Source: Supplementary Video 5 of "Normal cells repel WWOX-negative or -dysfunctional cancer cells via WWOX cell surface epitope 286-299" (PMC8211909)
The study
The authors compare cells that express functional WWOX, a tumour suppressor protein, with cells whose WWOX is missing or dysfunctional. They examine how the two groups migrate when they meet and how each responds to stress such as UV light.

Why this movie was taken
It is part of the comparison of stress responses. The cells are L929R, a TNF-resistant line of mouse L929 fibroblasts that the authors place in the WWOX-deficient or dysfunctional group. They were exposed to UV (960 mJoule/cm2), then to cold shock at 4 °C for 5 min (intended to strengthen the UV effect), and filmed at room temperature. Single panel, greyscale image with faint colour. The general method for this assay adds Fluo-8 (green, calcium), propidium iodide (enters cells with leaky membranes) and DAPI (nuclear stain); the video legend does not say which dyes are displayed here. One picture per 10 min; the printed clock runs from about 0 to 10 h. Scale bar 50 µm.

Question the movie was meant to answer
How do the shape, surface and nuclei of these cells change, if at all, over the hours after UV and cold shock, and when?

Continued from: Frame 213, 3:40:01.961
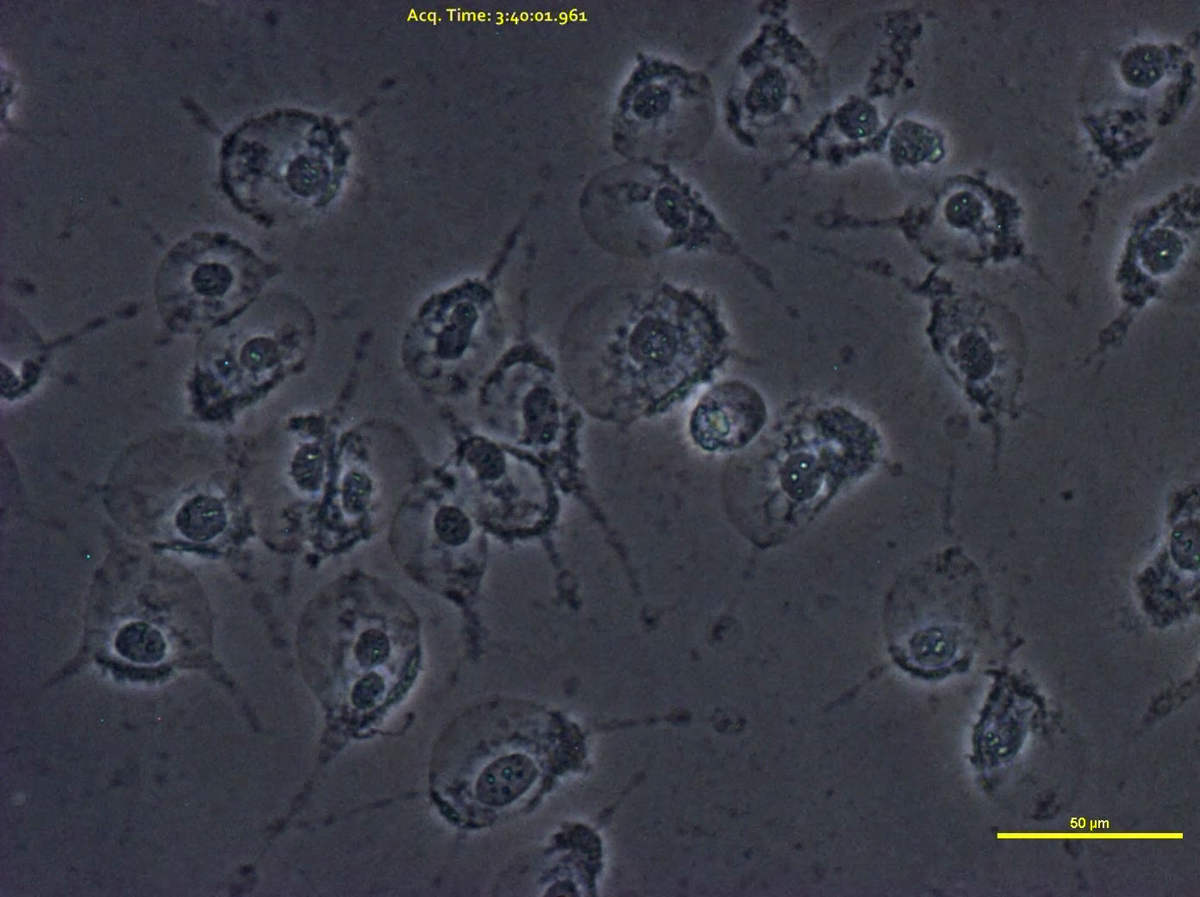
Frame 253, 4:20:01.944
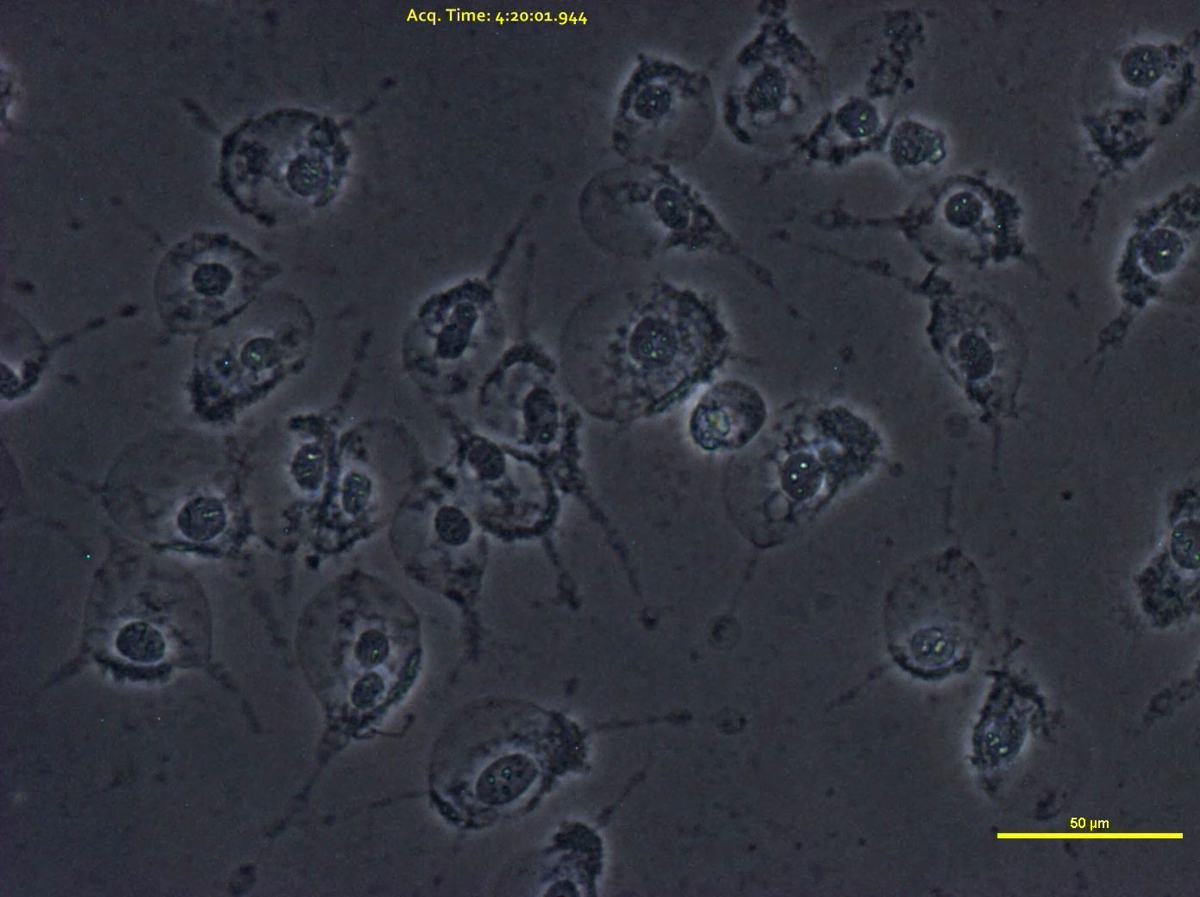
The swollen fibroblasts stay arrested for another 40 minutes. Across the field, envelopes keep their size, granular cytoplasm holds its clumps and rims, and process remnants remain anchored. Even the granules show no clear redistribution, so organelle transport and cortical contraction have probably stopped, as expected if ATP is depleted. The cells look dead or close to it, but shape alone cannot show when viability was lost or whether their membranes leak.

The nuclei are the part still changing. They keep their specks and do not fragment, but their area falls by a further 4% or so, and several grow brighter against the medium: the lower-right nucleus rises from about 1.1 to 1.3 times the medium, while the lower multipolar cell's nucleus hardly changes. A denser, thicker nucleus can lose its dark phase contrast in this way; slow dye binding is another possibility. Roughly three hours after the blebs enlarged, shrinkage without fragmentation still favours a lytic course over classical apoptosis.

The sphere at the process tip below the cell right of the round body keeps its round outline, so that membrane remains in place.

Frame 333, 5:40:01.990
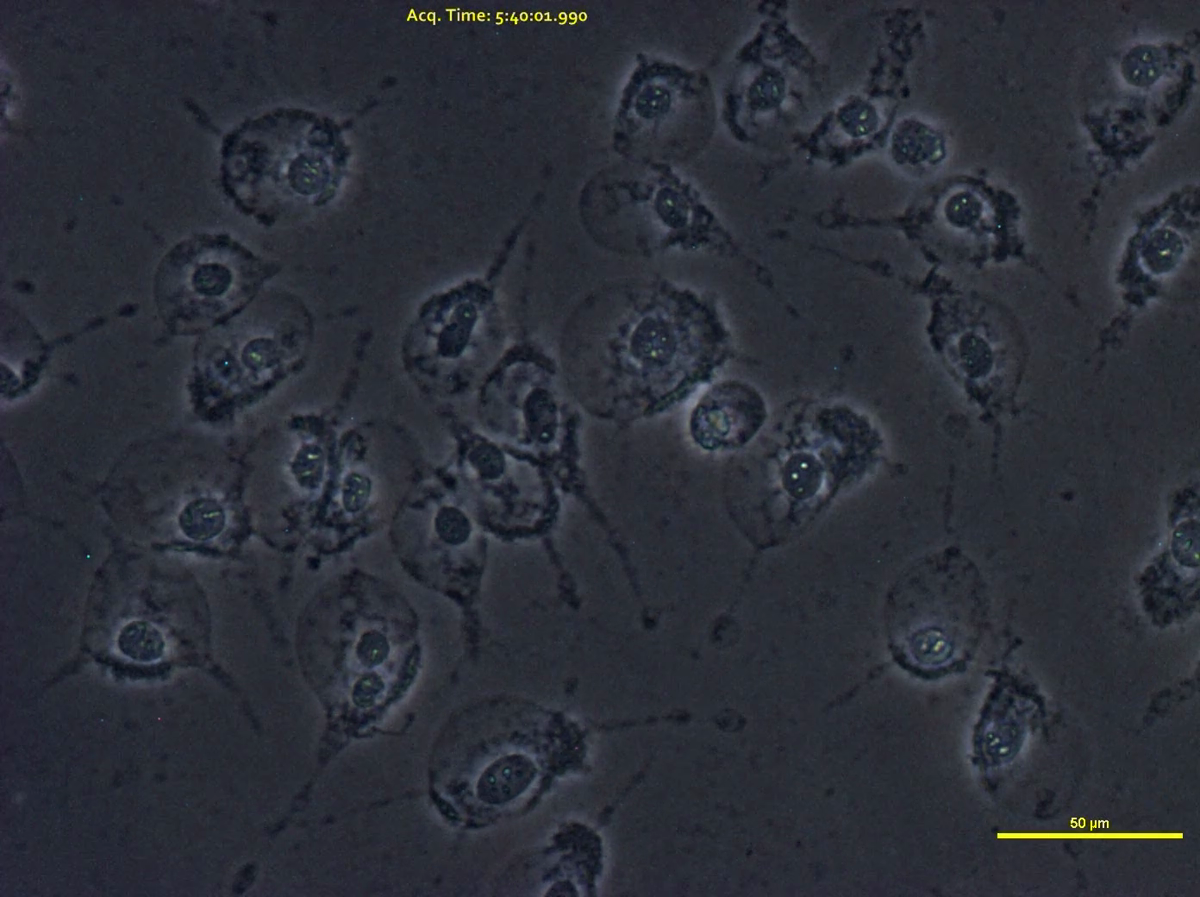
The swollen fibroblasts stay arrested for another 80 minutes, so the state reached by about three hours looks like an endpoint rather than a pause before recovery. No envelope clearly grows, retracts or collapses, granular clumps keep their places, and process remnants stay anchored. Living fibroblasts would be expected to shift organelles or ruffle over this time, even slowly at room temperature, so transport and cortical contraction have probably stopped for good.

Nuclei keep their outlines and the pattern of their specks, with no fragmentation, but shrink by a further 4% or so in area. Many also brighten against the medium: the lower-right nucleus goes from about 1.3 to 1.6 times the medium and the upper nucleus of the paired cells from 1.1 to 1.2, while the pale envelopes hardly change. A change confined to nuclei fits slow condensation or binding of a dye there better than a general change of illumination.

The round body and the small granular dead cell near the top keep nearly the same brightness, so they show no clear further loss of contents. Without a readable propidium iodide signal, membrane leakage remains unproven.

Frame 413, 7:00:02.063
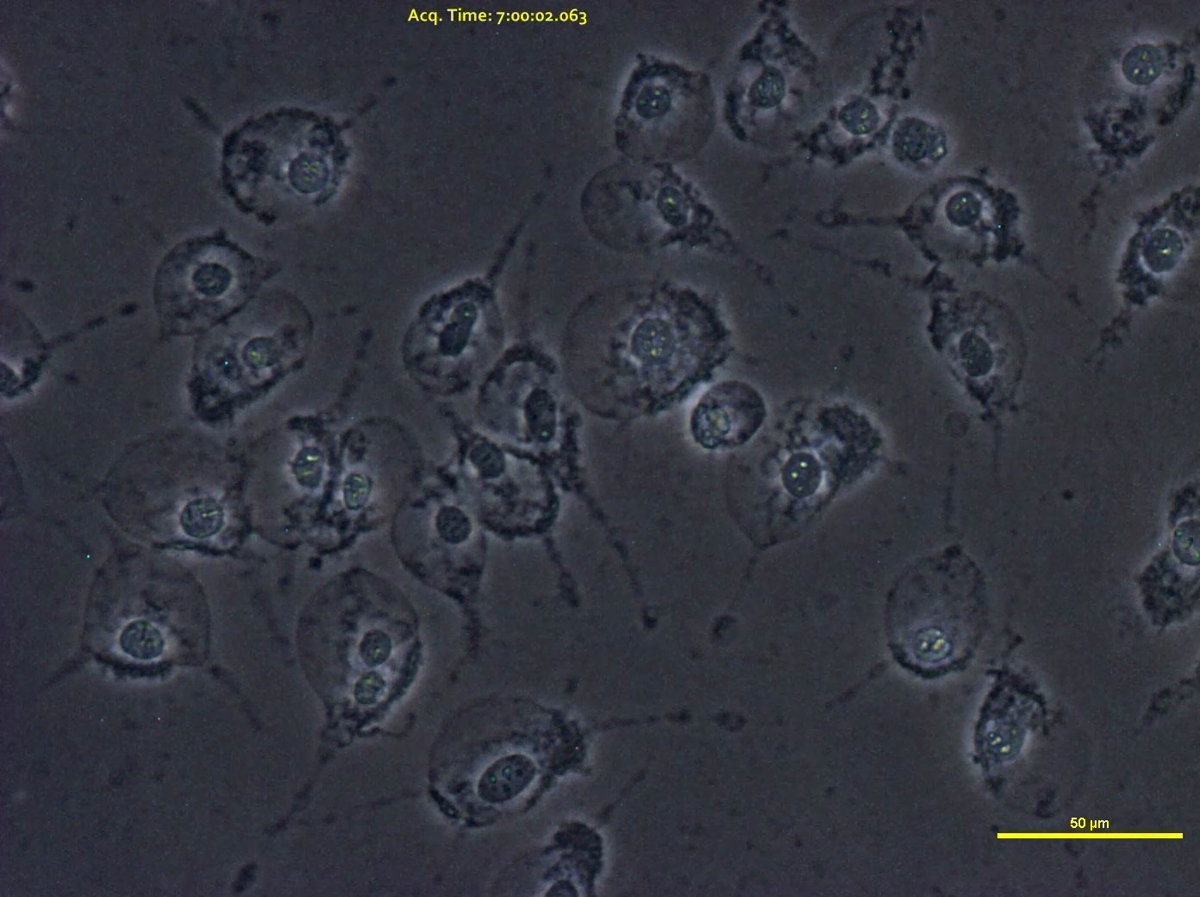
The swollen fibroblasts remain arrested for a further 80 minutes, so they have now kept nearly the same outer form for about four hours. No cell re-spreads, retracts its envelope, detaches or collapses, and cytoplasmic clumps and anchored process remnants hold their places. This fits dead cells whose residual cytoskeleton and adhesions keep the shape without active upkeep, though it does not date the loss of viability.

Inside that shell the nuclei go on changing. Their area falls by about 6% more, and several turn from darker to clearly brighter than the medium: the broad cell's nucleus reaches about 1.35 times the medium and the upper paired nucleus about 1.4, while the lower multipolar cell's stays near 1.0. The edges of cells sharpen together late in this interval, so a small focus change may add to the effect, but it would not by itself explain such unequal nuclei or the steady shrinkage. Progressive chromatin compaction is the likelier reading; dye uptake cannot be excluded. Nuclei stay whole, without the fragmentation expected of a late apoptotic course.

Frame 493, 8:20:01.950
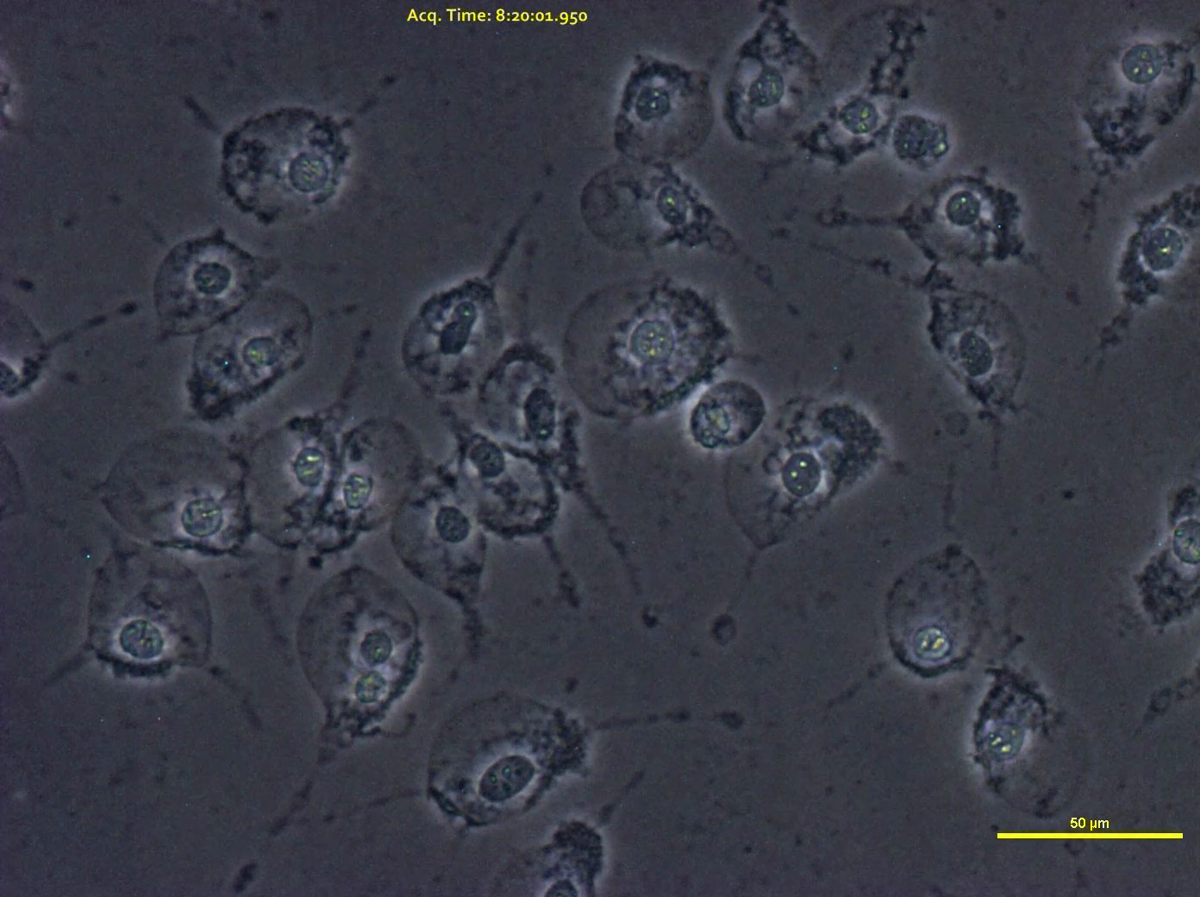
The swollen fibroblasts stay arrested for another 80 minutes, extending the plateau to more than five hours. No cell re-spreads, withdraws its envelope, detaches or collapses; granular clumps and anchored remnants keep their places. With transport and contraction apparently stopped, the remaining cytoskeleton, membrane and adhesions probably hold these shapes passively, as in dead cells.

The sphere at the process tip below the cell right of the round body does change: it is now only about 7 µm across, narrower than at 7:00, with a darker rim. It has probably lost water or contents slowly, as the neighbouring sphere did hours earlier, while the large envelopes keep nearly the same extent.

Nuclei remain whole with the same speck patterns, so late apoptotic fragmentation still has not appeared, but they lose about 4% more area and go on brightening; the upper paired nucleus is now about 1.6 times as bright as the medium. Persistent outlines argue against wholesale membrane disintegration, but smaller leaks remain possible and untested here.

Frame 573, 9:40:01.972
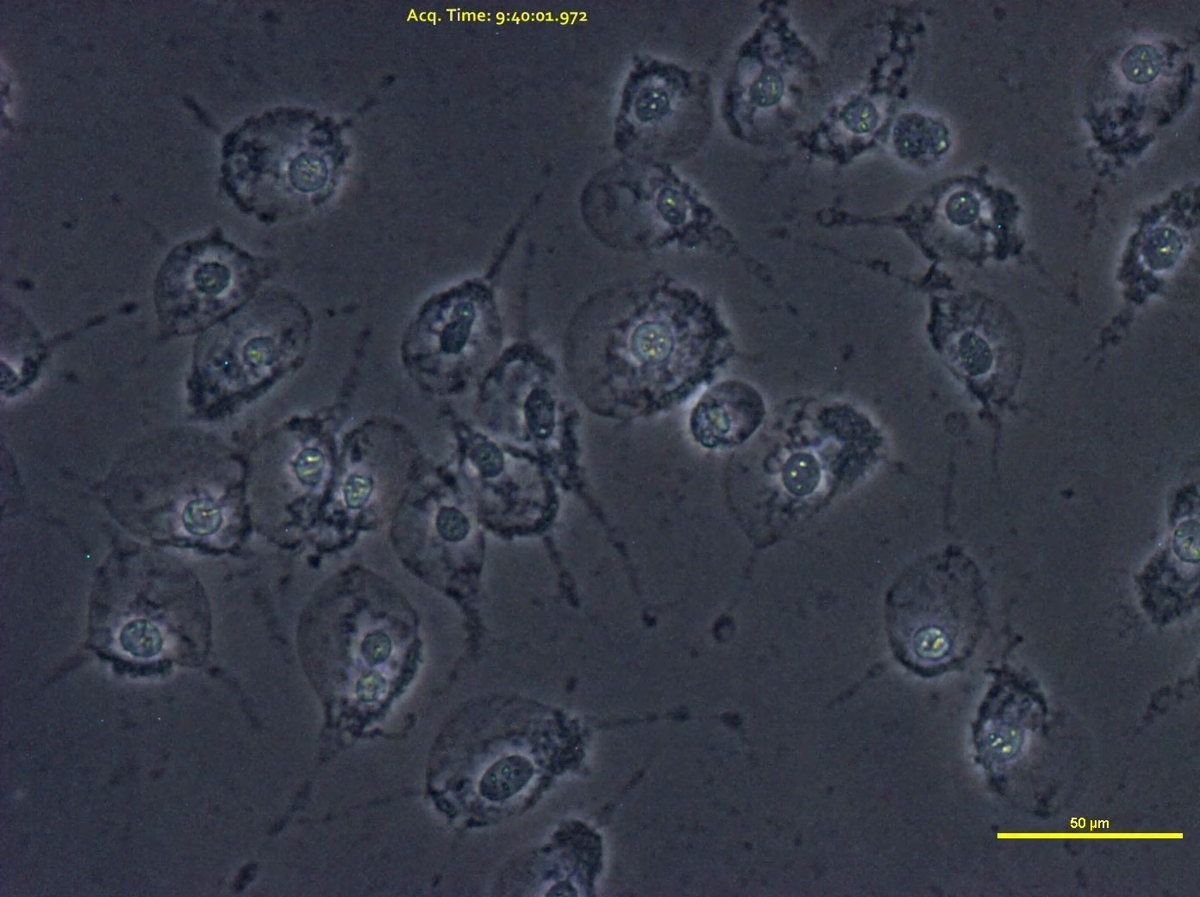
The swollen fibroblasts stay arrested for another 80 minutes, so the plateau has lasted more than six hours, to near the end of the record. Envelopes, granular clumps and anchored remnants keep their places, and no cell re-spreads, detaches or collapses.

Nuclei remain whole and their specks keep their places, but they are not static: area falls by about 3% more, and the nuclei of the broad cell and the paired cells reach nearly 1.8 times the brightness of the medium. The outward response therefore lies in the first two to three hours, with swelling of process tips, large blebs and then arrest, whereas nuclear condensation continues for hours afterwards. It probably no longer needs a living cell: once ions and proteins re-equilibrate, chromatin could compact passively. Together this best fits non-apoptotic, lytic-type injury, probably with failed ion balance and a weakened cortex. Without an untreated or WWOX-functional comparison in this movie, the course cannot be attributed to WWOX loss, and UV and cold effects cannot be separated.

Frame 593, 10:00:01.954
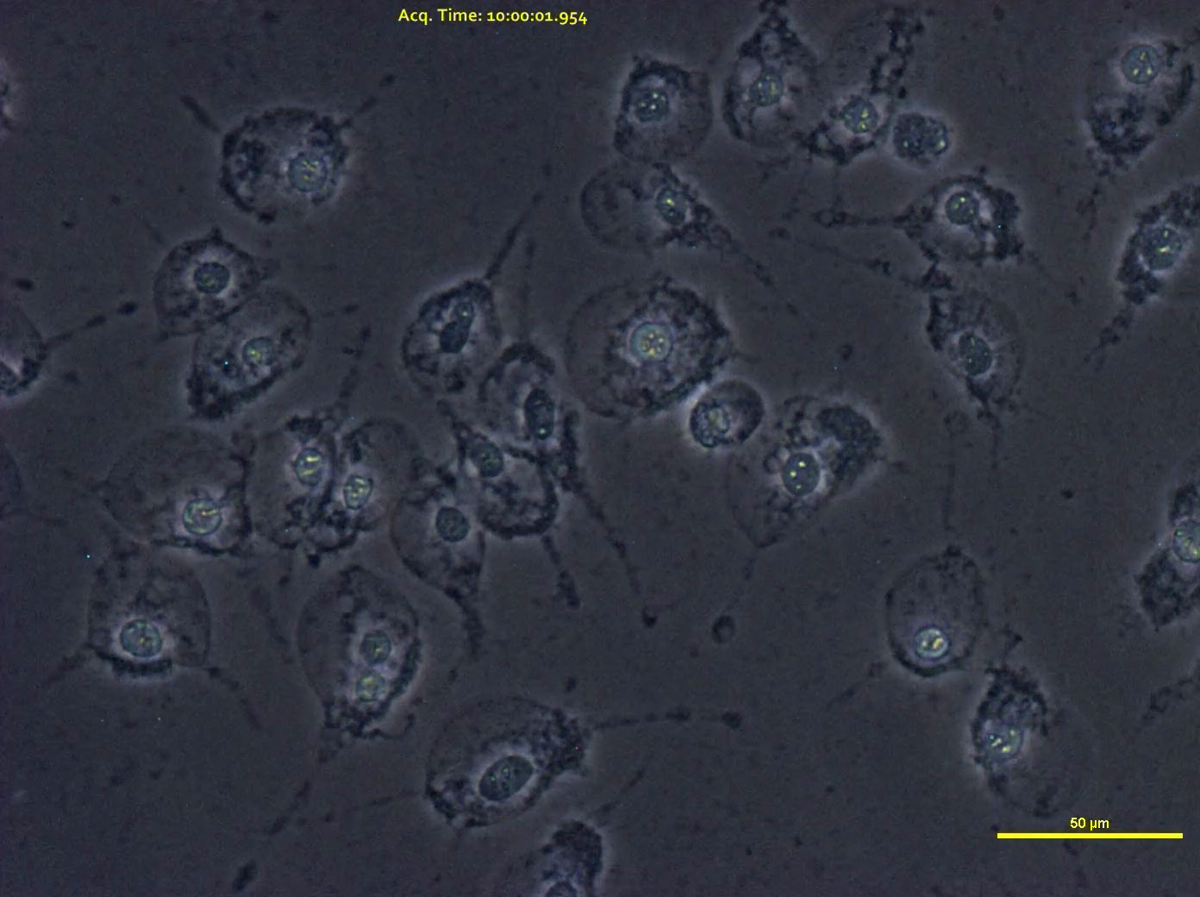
The swollen fibroblasts stay arrested through the last 20 minutes to the end of the record at 10 h. Envelopes, granular clumps and anchored remnants hold their places, and nuclei keep their size, outlines and speck patterns, so their slow shrinkage has nearly run its course. They remain compact and bright, the broad cell's nucleus almost twice as bright as the medium, and still unfragmented. About seven hours without recovery or movement strongly suggests death, with residual cytoskeleton and adhesions keeping the shape.

In other cells, UV followed by cold has been reported to cause "bubbling" death, in which one nitric oxide-containing bubble arises from the nucleus, nuclei condense, and caspases are not activated (PMC4480731). Condensed, unfragmented nuclei are compatible with that course. The pale bulges of these cells, which broadened into envelopes around the whole cell, resemble it less, and no bulge could be traced to a nucleus here. This movie cannot show what filled the bulges, and membrane leakage remains untested.

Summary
A spread fibroblast keeps its shape through adhesions, cytoskeletal support and ATP-driven ion balance, and in these L929R cells that upkeep failed within hours of UV and cold shock. For the first 20 minutes the cells held their long processes almost unchanged. By 30 minutes a few process tips had knobs, which rounded into dark spheres by 40 minutes and then widened and paled. Cell bodies began bulging at about 50 minutes, and most carried one large bleb by 70 minutes. Late cells followed by about 2 h, as bulges broadened into pale envelopes and granular cytoplasm was pushed into rims. From about 3 h to 10 h the cell bodies stayed nearly motionless, with anchored process remnants and no recovery, while the nuclei went on shrinking and brightening without fragmenting. Probably the membrane detached from a weakened cortex as water entered, as in oncosis, where sodium influx and swelling produce blebs and rupture (PMC3513597). Nuclear gas "bubbling" death (PMC4480731) is an alternative. Seven hours of arrest strongly suggests death, but its exact time is unknown.

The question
The movie answers for shape, surface and nuclear size. The spindle cells at 0 h are mostly bulging at 1:10, are swollen and cleared by 3:40, and look nearly the same at 7:00 and 10:00. Nuclei stay whole but condense: ten clearly outlined ones lose about 38% of their area from 1:50 to 10:00 (median), 22% of it after 3 h relative to their size then. In the authors' companion movie of WWOX-functional L929S cells, dark compact bubbles appear within the first half hour and the cell bodies keep their outlines longer; the authors name that course bubbling death and this one pop-out explosion death. Two cell lines in separate movies cannot show that WWOX makes the difference, and with no untreated control UV and cold cannot be separated. What fills the bulges and whether membranes leak are also open.

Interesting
First, nuclear condensation outlasts the visible collapse. Many nuclei go from darker than the medium at 3 h to 1.3 to 2 times as bright at 10 h, while most envelopes hardly change; the lower multipolar cell's nucleus shrinks but brightens little. The rise appears in all colour channels, so it looks more like compacted chromatin altering phase contrast than a single dye, but dye entry is possible. Confidence is high for shrinkage, moderate for brightening, low for its cause. Separate dye channels and a no-dye control would test it.

Second, the cell right of the round body loses its upper bulge between 1:10 and 1:20, as an envelope appears on the opposite side. It burst, was absorbed or was replaced. Confidence is fairly high for the change. Faster imaging with membrane, cortical actin and nitric oxide probes would distinguish these.

Third, bright vesicles in two neighbours mostly vanish by 1:10, before full swelling. They could be vacuoles collapsing, or lipid droplets hidden by the shape change. Confidence is low; lipid and lysosome dyes would help.

